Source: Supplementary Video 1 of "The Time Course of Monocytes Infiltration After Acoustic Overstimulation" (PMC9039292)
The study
The authors expose mice to loud white noise (120 dB for 1 h) and follow immune cells in the cochlea over the next days, using flow cytometry, immunostaining, live imaging and gene expression.

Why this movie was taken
To look at labelled cells in the collecting venule of the basal turn in a living animal, 1 day after noise. The mouse is an anaesthetised CX3CR1 GFP/+ animal; the cochlea was surgically exposed, the stapedial artery ligated and the bone drilled thin. Two-photon imaging, one view, 30 µm stack, 1 frame per minute. Green: Cx3cr1-GFP (monocytes and macrophages). Red: Texas-red dextran injected into the blood. Blue: second harmonic signal from bone. Labels and lines on the opening frame mark the round window, collecting venule and spiral ligament (basal turn). Coloured lines are tracks of manually selected cells, made in IMARIS; the bar at lower right is the time colour scale. Scale bar 50 µm; the clock at lower left runs from 0 to about 21 min.

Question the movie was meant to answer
Where are the GFP-labelled cells relative to the venule, and do any of them change position or shape over time?

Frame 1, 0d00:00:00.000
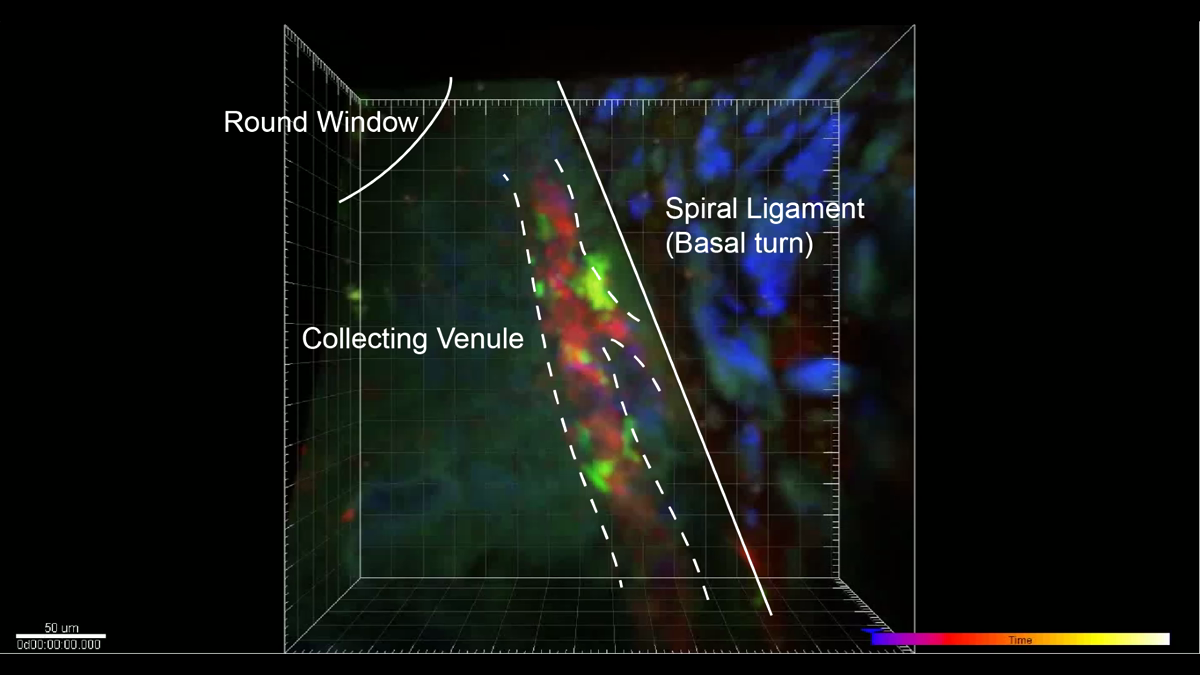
The collecting venule drains blood from the basal turn of the cochlea, taking in tributaries from the spiral ligament side; here one side branch joins the main vessel. Elsewhere in the body, venules are the main exit for leukocytes, because flow is slow and endothelium activated by injury displays adhesion molecules that let monocytes roll, arrest, crawl and cross the wall. The cochlea also keeps resident macrophages, some of them against its vessels. Cx3cr1-GFP labels both populations, so the reporter alone cannot separate recruited monocytes from residents; behaviour over the next 21 minutes may help.

One day after noise, the venule still carries plasma, since Texas-red dextran marks it and its branch mouth without an obvious leak around it. The dextran is patchy, perhaps because packed blood cells exclude it. GFP-positive cells concentrate at this vessel: a large, bright, irregular group, probably several cells, sits on the wall just beside the branch junction, and smaller ones lie along the margins and overlap the dextran further along. The surrounding tissue holds few. Cells carried freely in blood would cross the field far faster than one frame per minute, so these are probably adherent or perivascular. A projection through 30 µm cannot yet show which are inside the lumen, and one frame cannot show whether any move.

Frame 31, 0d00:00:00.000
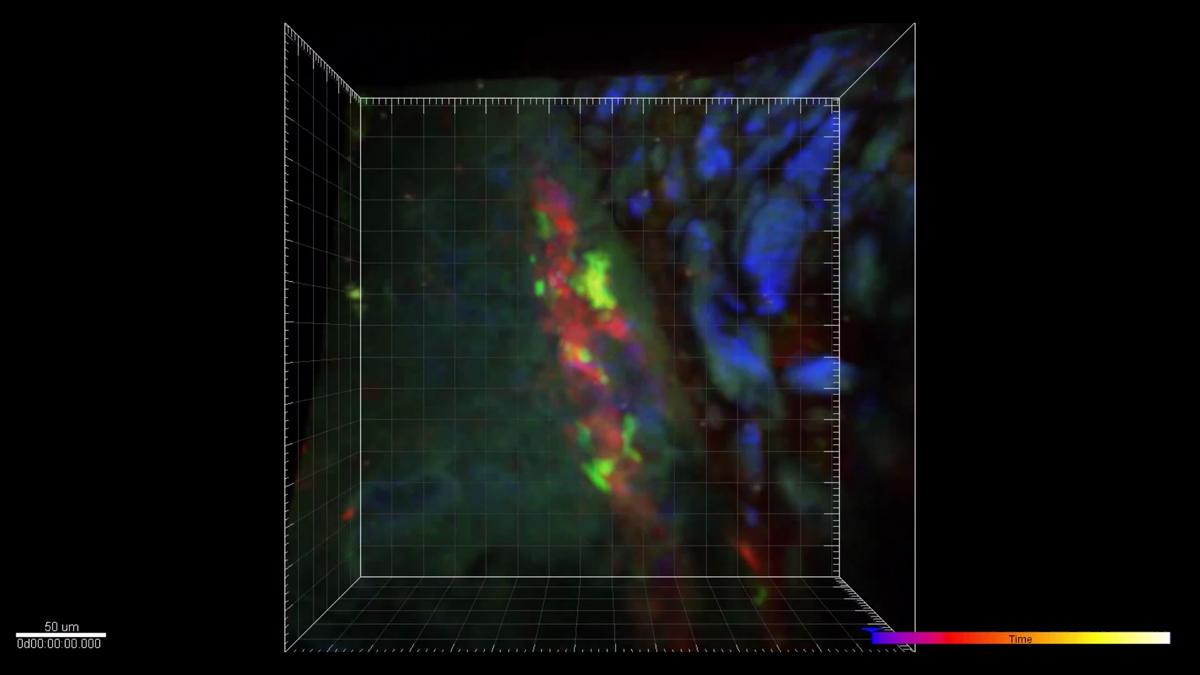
No time has passed, since the clock still reads zero and only the labels have been removed, so the GFP-positive cells have neither moved nor changed shape. This remains the starting state against which any movement must be judged.

With the outlines gone, the cells along the venule differ in form. Small, compact ones sit on the margin facing the round window, while those beyond the branch are more elongated or irregular, one of them already forked. In other vessels, rounded leukocytes are often newly arrested and stretched ones crawling or perivascular, but shape alone cannot assign these cells. The gaps in the dextran could be packed blood cells, slow or uneven flow, or weak signal at depth.

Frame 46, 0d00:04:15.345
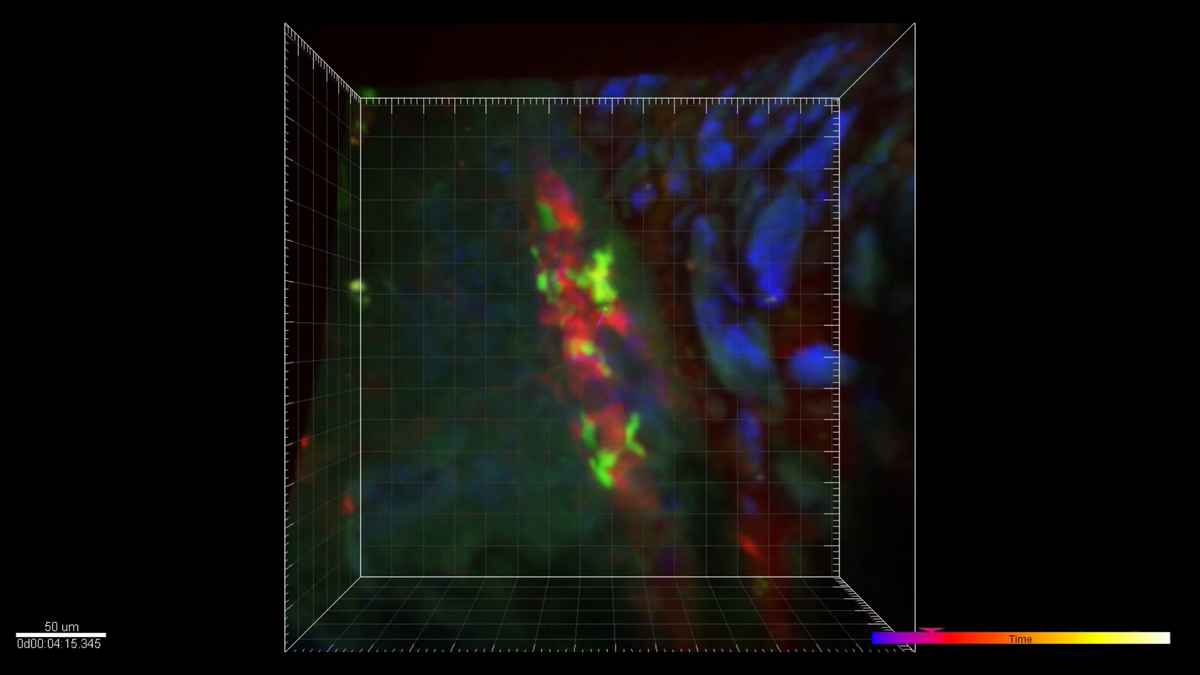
One GFP-positive body now moves along the venule while the other cells stay put. It becomes distinct by about 2 min over the dextran beside the branch mouth and advances toward the large group at the junction, reaching its edge, where a fainter GFP body has lain since the start. Its short track covers roughly 8-10 µm in about two minutes, more than the slight drift shared by cells and bone. That is far slower than blood flow, so it is probably a cell crawling on the endothelium or just outside it, using integrin grip and actin-driven protrusion. It could also be a protrusion of a deeper cell. The tracked body is drawn more sharply than its neighbours, so its first appearance may mark where manual tracking begins, or a change of depth, rather than arrest from the blood.

The large group and the elongated cells further along remain anchored. The elongated cells and their neighbours thicken and thin together from minute to minute, which points to tissue movement during each stack rather than active protrusion. GFP on the margin facing the round window brightens a little, and sharper focus may explain this. No cell visibly exits into the tissue.

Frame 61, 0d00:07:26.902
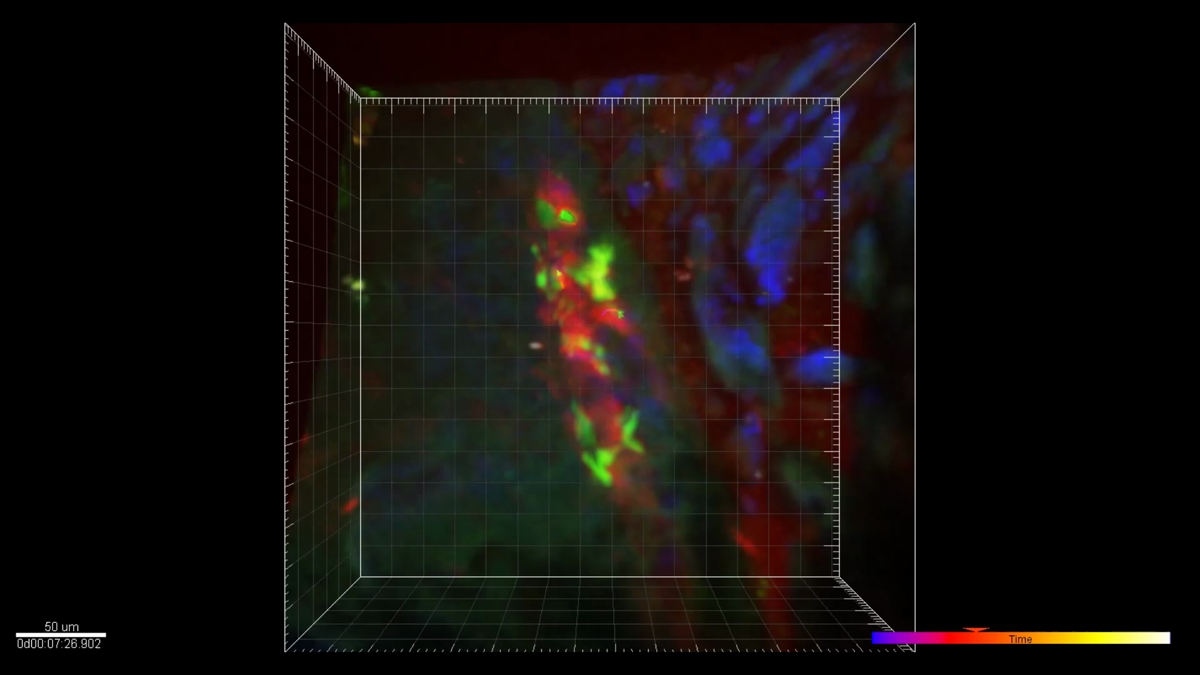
The crawling cell does not settle at the large group. It turns beneath it into the branch mouth and moves along the dextran there, about 10 µm over three minutes, roughly half of it in the first minute. In other vessels, patrolling monocytes make sharp turns like this on endothelium (PMC5742122), and the path over dextran fits crawling on the inner wall, though a cell just outside would project the same way.

Near the end of the venule opposite the elongated cells, a small GFP spot appears on the dextran by about 5 min, then enlarges beside a cell already there. A cell may have arrested from the blood and spread, or a deeper cell may have come into view or simply been picked for tracking. Another small body appears by about 6.5 min over the dextran, between the cells on the round-window margin and the large group, and moves almost 9 µm in the next minute, so it is probably a second crawler.

The large group and the elongated cells stay anchored, and no GFP-positive cell clearly leaves the vessel. Dextran-channel signal in the spiral ligament begins to climb, about 15-30% since 4:15, while the venule's own hardly changes. Plasma may be leaking, but the bone signal dims, so a depth shift could contribute.

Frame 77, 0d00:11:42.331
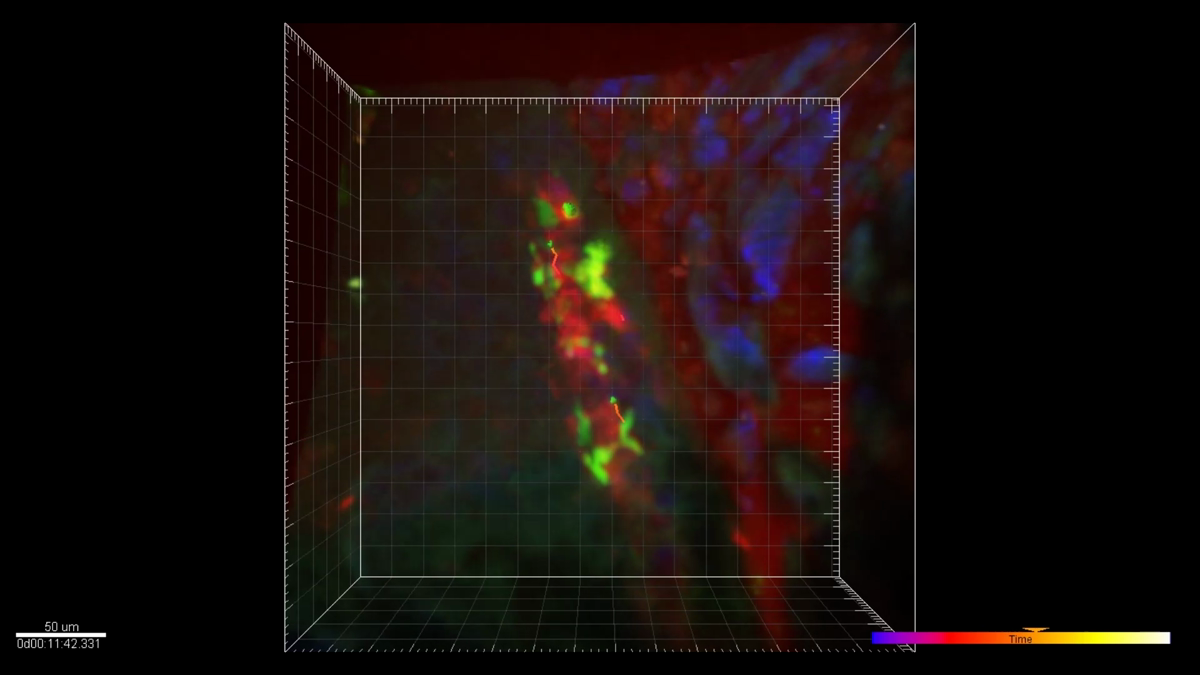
A second and a third small GFP-positive cell now travel along the venule, while the first crawler is lost from view. The second leaves the dextran beside the cells on the round-window margin and moves 15-17 µm, mostly in the first two minutes, then pauses for a minute before going on. The third appears at the tip of an elongated cell by about 8.5 min and advances about 12 µm. It may have been resting there, although a protrusion could look similar.

Both head along the vessel toward the end opposite the elongated cells. Shared flow or chemical cues could align them, but flow direction is unknown. At several micrometres per minute, this still suggests crawling on or beside endothelium, perhaps by recruited monocytes.

The first crawler goes 4-5 µm further into the branch mouth, then disappears by about 9.5 min; it may have detached, moved on along the branch or changed depth, or its tracking may have ended, so this is not evidence of exit into tissue. The recently appeared far-end cell elongates and then compacts while shifting only about 4 µm. The large group remains in place. Dextran signal keeps rising in the spiral ligament and now also on the round-window side, consistent with leak or with fluid carrying dextran over the surgical surface.

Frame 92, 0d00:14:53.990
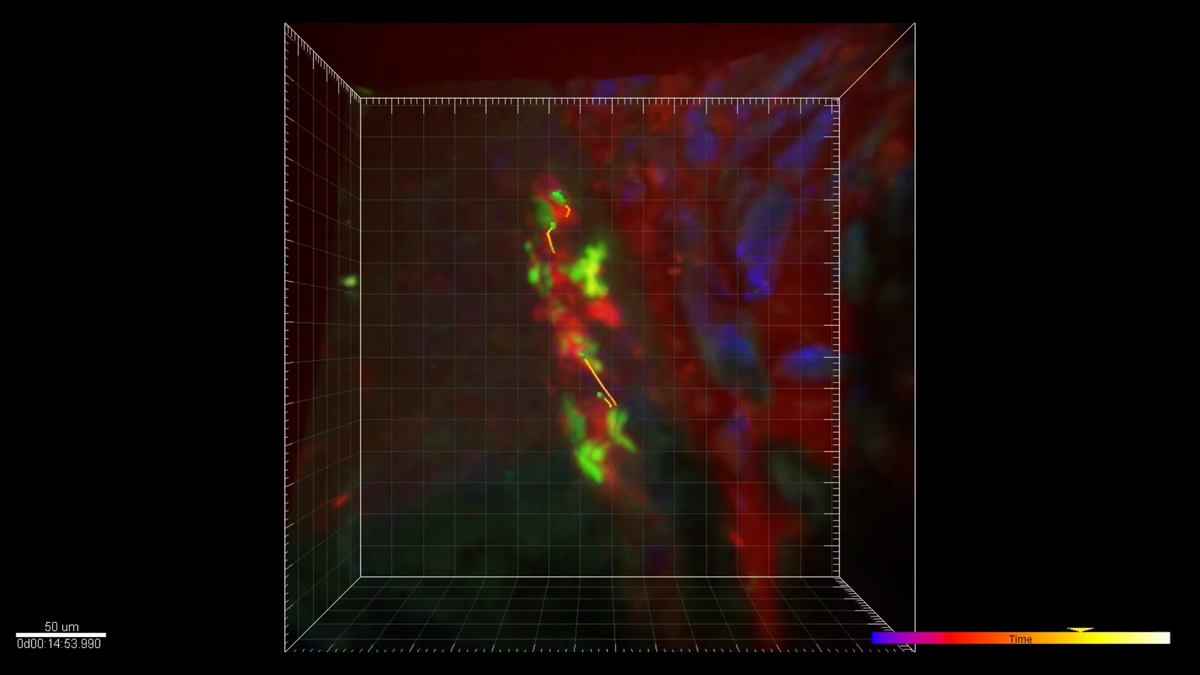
The cell that left the elongated cell's tip is now clearly migrating on its own. It covers about 30 µm along the venule in three minutes, at roughly 10 µm/min, and reaches the GFP-positive cells midway along the vessel. That distance makes a protrusion unlikely. In other microvessels, patrolling monocytes crawl on endothelium at about 9-17 µm/min, held by LFA-1 integrin (PMC5742122). A recruited or patrolling monocyte would fit, but the reporter cannot settle this.

A second, smaller GFP body appears near the same tip by about 12.8 min and moves several micrometres the same way, more slowly. It may be another crawler or a detached fragment.

The crawler by the round-window margin advances about 10 µm, bending toward the far-end cells. There, the mobile bright cell shifts about 7-8 µm along a curved path. The shared direction could reflect flow or a guidance cue. The large group holds its place, and no cell visibly enters the tissue. Dextran signal continues to build around the venule, most strongly in the spiral ligament, while the venule's own stays nearly steady.

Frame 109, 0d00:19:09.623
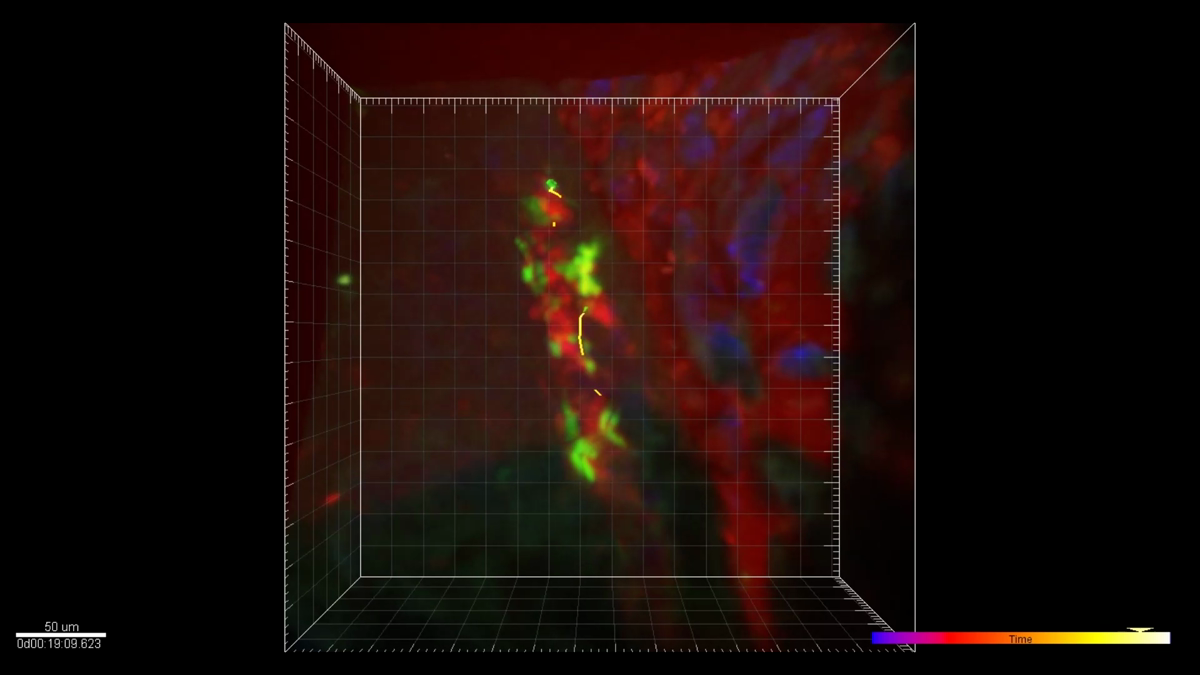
The fastest crawler keeps patrolling the venule instead of stopping among the GFP-positive cells midway along it. It passes them, leaving them in place, and covers about 25 µm in four minutes along the dextran to the branch mouth, close to the large group. Its speed falls from roughly 10 to about 6 µm/min, perhaps because adhesion strengthens or it meets a local cue near the junction, where the first crawler also turned. A steady path along the vessel supports crawling on endothelium, but the projection cannot exclude a perivascular route.

The smaller body near the elongated cell's tip moves a few micrometres, then is lost by about 17 min, as is the crawler from the round-window margin after it nears the far-end cells. Detachment, a depth change, the end of manual tracking or, for the latter, merging with neighbours could explain this. The far-end cell shifts about 7-9 µm farther outward and looks more compact. The large group and elongated cells stay anchored, and no exit into tissue is visible. Dextran signal in the upper spiral ligament, beside the venule, is now more than twice its starting level but is levelling off.

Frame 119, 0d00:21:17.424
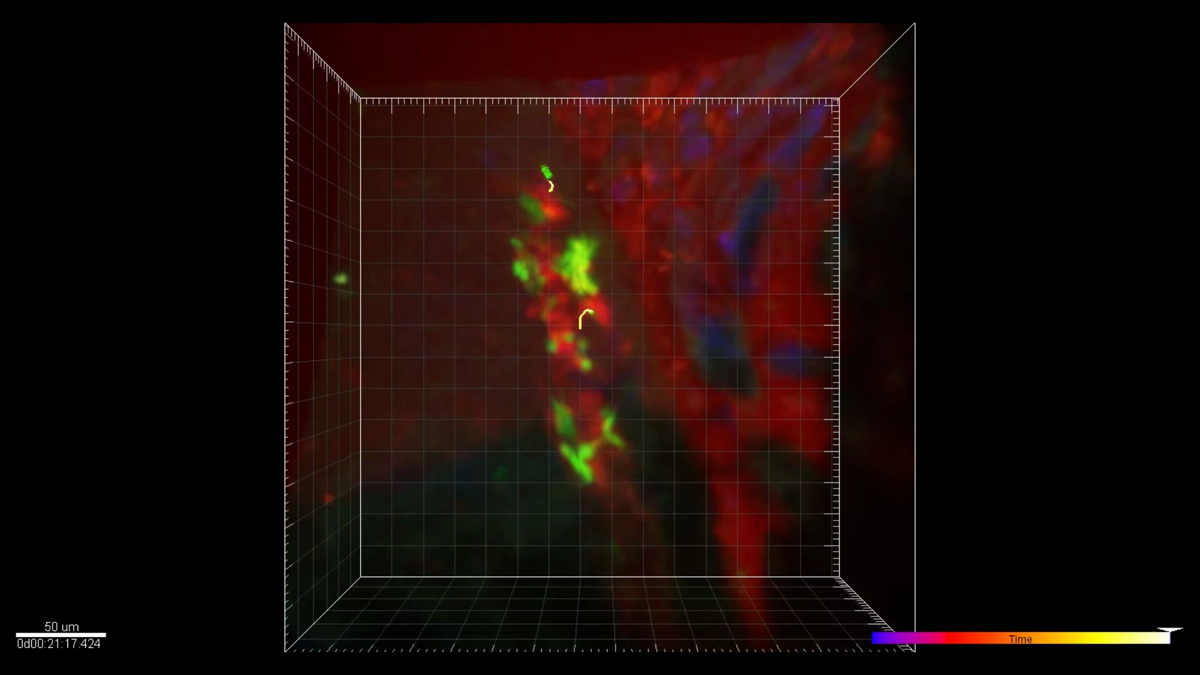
The fastest crawler slows and turns into the branch mouth. Its straight run along the venule bends into a hook over the dextran, and it adds only about 5 µm in two minutes. The first crawler also turned into the branch here, so the junction may hold altered flow, stronger adhesion or a local chemokine cue, although two cells are too few to show this.

The far-end GFP-positive cell moves about 5 µm farther outward after allowing for tissue drift, and stretches from compact to elongated, as a crawling cell does when it extends its front. The anchored cells show no lasting change: the forked one beyond the branch looks thin again, as it did at the start, after thickening briefly several times together with its neighbour. The large group's broader outline is probably the same tissue movement.

Over 21 minutes, most GFP-positive cells stay anchored at the venule, while a few crawl along it. None visibly enters the tissue, and whether the crawlers are inside the lumen remains unresolved. Dextran signal around the venule ends well above its start although the venule's own is nearly unchanged, so leakage is possible, but bone signal has fallen to about a third and fluid over the tissue or a depth shift could also explain it.

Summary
The collecting venule drains the basal turn. One day after noise, it holds a cluster of Cx3cr1-GFP cells while nearby tissue holds few. Most stay anchored for 21 minutes, including the large group beside the branch junction and the elongated cells beyond it; their outlines only fluctuate together, as moving tissue would make them do. A few small cells move. One is distinct beside the branch mouth by about 2 min, reaches the large group by 4:15, turns into the branch mouth, and is lost by about 9.5 min. A second, from about 6.5 min, travels from the inner side of the round-window margin toward the far end. A third separates from an elongated cell's tip after 8.5 min, covers about 30 µm between 11:42 and 14:54 at roughly 10 µm/min, then slows to about 6 µm/min and hooks into the branch mouth by 21:17. A far-end cell shifts outward and elongates late. These speeds fit LFA-1-dependent patrolling, known for monocytes in other microvessels (PMC5742122), but the movie does not show the adhesion molecules. Meanwhile dextran signal more than doubles in the upper spiral ligament, beside the venule, and on part of the round-window side, while the venule's own hardly changes.

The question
The movie answers the question partly. GFP-positive cells lie along the venule's margins, beside its branch junction and over its dextran, as the 0:00 frame shows. Some change position: 4:15 shows the first crawler's path, 11:42 and 14:54 show two others, and 21:17 shows the fastest turning. The clearest shape change is in the mobile far-end cell, which goes from compact at 19:09 to elongated at 21:17; anchored cells show no lasting one. The authors' legend reads the moving cells as monocytes crawling inside the venule and the large immobile ones as resident perivascular macrophages. The behaviour fits, but a 30 µm projection cannot place cells inside or outside the wall, and GFP marks both types. Tracked cells are drawn more sharply than others and vanish with their tracks, so appearing and disappearing is not evidence of arrest or exit. No exit into tissue is visible. Without an unexposed ear here, none of this can be attributed to noise.

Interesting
Two crawlers turned into the branch mouth, and the large group sits beside it. The junction may offer slow flow, strong adhesion or a chemokine source. Confidence is low with two cells. Mapping flow and staining ICAM-1 and CCL2 there, with many tracks, would test this.

Dextran signal begins to rise in the spiral ligament by about 4 min and on the round-window side about two minutes later, with a sharp edge and no rise beyond it. Vessels may be leaking, since noise raises blood-labyrinth barrier permeability in guinea pigs (PMC4299297) and monocyte recruitment follows fibrinogen leakage in noise-exposed mice (PMC12492497). However, bone signal falls to about a third, and a depth shift, heating, or surgical bleeding pooling over the tissue could also do this. Confidence in leakage is low. Fixed-depth imaging with two dextran sizes, in quiet and noise-exposed ears, would help.

The large group carries about 1.5 times more dextran-channel signal than other GFP cells of equal GFP brightness, so bleed-through alone is unlikely. Dermal perivascular macrophages capture blood-borne macromolecules (PMC4961461), so these could be residents sampling plasma; autofluorescence or overlapping blood could look the same. Confidence is low. Imaging before dextran injection, then sectioning with CD206 and Ly6C or a CCR2 reporter, would distinguish these.

